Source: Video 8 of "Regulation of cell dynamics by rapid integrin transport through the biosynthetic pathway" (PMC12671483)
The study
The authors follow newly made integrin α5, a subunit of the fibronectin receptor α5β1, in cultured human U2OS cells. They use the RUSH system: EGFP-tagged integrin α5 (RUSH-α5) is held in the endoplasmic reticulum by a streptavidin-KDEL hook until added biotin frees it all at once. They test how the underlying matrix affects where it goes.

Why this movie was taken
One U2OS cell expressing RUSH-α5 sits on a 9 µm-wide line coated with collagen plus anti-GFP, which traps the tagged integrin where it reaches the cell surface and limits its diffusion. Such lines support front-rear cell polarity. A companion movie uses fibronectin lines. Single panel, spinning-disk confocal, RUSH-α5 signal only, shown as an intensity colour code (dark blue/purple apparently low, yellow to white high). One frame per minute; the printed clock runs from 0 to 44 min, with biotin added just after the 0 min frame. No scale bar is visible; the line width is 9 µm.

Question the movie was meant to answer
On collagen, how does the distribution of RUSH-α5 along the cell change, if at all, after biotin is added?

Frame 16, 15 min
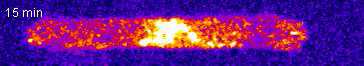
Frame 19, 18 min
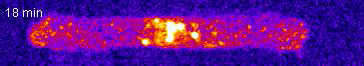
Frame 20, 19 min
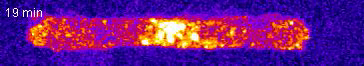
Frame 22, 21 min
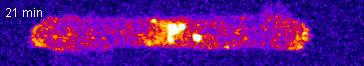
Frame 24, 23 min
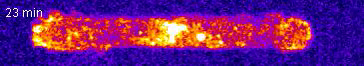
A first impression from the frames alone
Integrin loads both ends without visible build-up along the shaft, although the line should trap it along its whole length. Seen: at 17 min both tips rise while the shaft stays level. The tips stay enriched in the dim 18, 21 and 22 min frames, and the tapered tip already shows an edge-hugging C-shape at 18 and 21 min. Background: anti-GFP coats the line and should hold tagged integrin near where it surfaces. Inference: random fusion under the whole cell should leave a growing signal on the shaft too. Its absence points to fusion, or antibody access, restricted to the ends on collagen, so delivery may be spatially controlled without the α5β1 ligand but with two sites instead of one. Falling ER signal on the shaft could hide a modest surface gain there.

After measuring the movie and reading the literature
New integrin brightens cell ends first, shaft later
In one cell on a collagen line, newly released integrin brightens both ends from about 17 minutes while the shaft looks flat, but the shaft also brightens modestly after about 23 minutes, so the early flat stretch does not show that delivery is restricted to the ends.

The deciding test, surface-only or single-fusion imaging along a collagen line with and without anti-GFP, cannot be run on these movies. What follows concerns one cell.

When integrin alpha5 is released from the ER, both ends of this cell brighten before the middle. The first reader saw this correctly for 17-22 min. The two tips rise from 57 to 99 and 61 to 88 display units, while the two shaft regions barely move (52 to 56, 49 to 53). Tip-to-shaft ratios, which ignore the movie's flicker, rise from 1.06 to 1.77 and 1.24 to 1.64.

The stronger claim, that the shaft fails to load, does not hold in either shaft region. The left shaft first loses signal as the ER drains. Both later gain: dim frames go from 46 to 66 while the core falls, so a gain step is not the whole cause. At matched brightness the texture also changes from grainy to smooth, as expected if surface membrane replaces ER, though that identity is inferred. The gain is modest as a share of the cell (0.67 to 0.80 left, 0.64 to 0.72 right by 29-35 min), and the left share only regains its starting value. After 36 min most regions rise together, so the 60-78% absolute rise may be inflated. An edge-hugging rim is absent at 18 min, present at 21, and mostly sustained from 23.

The early end bias is real in this cell; its cause is open. ER loss probably hides some shaft gain, though by rough extrapolation not a tip-sized one. Thin tips could look brighter simply because one optical section catches more membrane; height was not measured. In the only other collagen cell (Video 5), the tail loads ahead of the shaft but the front does not, so two-ended loading does not repeat (0 of 1). Its CD59 channel cannot serve as a control because it tracks alpha5 almost pixel for pixel in the merged video. On fibronectin (Video 7) one end loads, the near shaft follows and the rear stays flat.

The source paper plots both ends for 38 collagen-line cells but not the shaft. In unconstrained collagen cells it finds no significant adhesion recruitment at 20 min, which speaks against generalising early loading. Exocytosis restricted to zones near adhesions, for several cargos and with the same kind of trap, was reported in 2019 (PMC6605799). What is left as new is the end-then-shaft order in one cell, and whether late shaft signal is local fusion or inward spread remains undecided.

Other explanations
1. Geometry/optical section (about 40% as a main contributor; overlaps with the best reading). Thin tips would put dorsal, ventral and edge membrane in one section, so even delivery would look brighter there. Cell height was not measured. Against: it does not by itself give a later shaft rise. I first took the matching CD59 rise in Video 5 as support; it is withdrawn, because alpha5 and CD59 pixels correlate at 0.91-0.99 in the merged video, so the channels are not independent as decoded.

2. Trap failure and inward spread (about 20%). For: fitted half-rise 19.5 min at the left tip, 20.4-21.1 min at 58-106 px, about 32-39 min in right shaft. Against: left intervals overlap or nearly do, some right fits hit the 40 min bound, and order is not monotonic (outermost right tip 25.5 min, just inside 20.5).

3. Uniform fusion fully hidden by ER loss (about 10-15%). Estimated masking is too small, but assumes a steady decline and similar ER at tip and shaft.

4. Gain, focus, drift, bleaching, saturation, colour scale: under 5% for the early tip effect (ratios and shares change); about 15% for most of the late shaft rise, since all regions rise together after 36 min. Bleaching would oppose a rise.

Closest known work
Nearest outside paper opened: PMC6605799 (Fourriere 2019). RUSH plus anti-GFP trapping in HeLa cells puts exocytosis at hotspots near focal adhesions for several soluble and membrane cargos, other zones silent; direct tracks to adhesions not detected on poly-lysine. Same: restricted arrival on a uniform trap without the cargo being a matrix receptor. Differs: not alpha5, not collagen lines, no end-versus-shaft time course.

PMC12671483 (source, opened): both ends on collagen lines plotted for 38 cells; shaft not plotted.

Left as new: only the end-then-shaft order in 1 cell.

PMC9061791 and PMC6070338: search entries only, not opened; localised secretion near adhesions by title/abstract.

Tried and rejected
- Strict no-build-up on the shaft: rejected in 2 of 2 shaft regions, though the late gain is modest by share.
- CD59 in Video 5 as an independent control: withdrawn, pixel correlation with alpha5 0.91-0.99.
- Video 5 as a repeat of two-ended loading: not a repeat, front end matches the shaft.
- C-shaped edge at 18 min: not measured as a rim.
- Background as a gain proxy: correlates with brightness (r=0.66), too narrow to calibrate.
- Lateral rim on the shaft as a surface marker: no clear late change (left 1.06 to 1.02).
- Inward wave from timing fits: parameters trade off, some hit a bound.
- Automatic end detection in Video 7 failed in dim frames; fixed regions used. From 12-16 to 36-44 min: left tip 11 to 175, near shaft 30 to 60, rear tip 11 to 15, so the method can report a flat region.

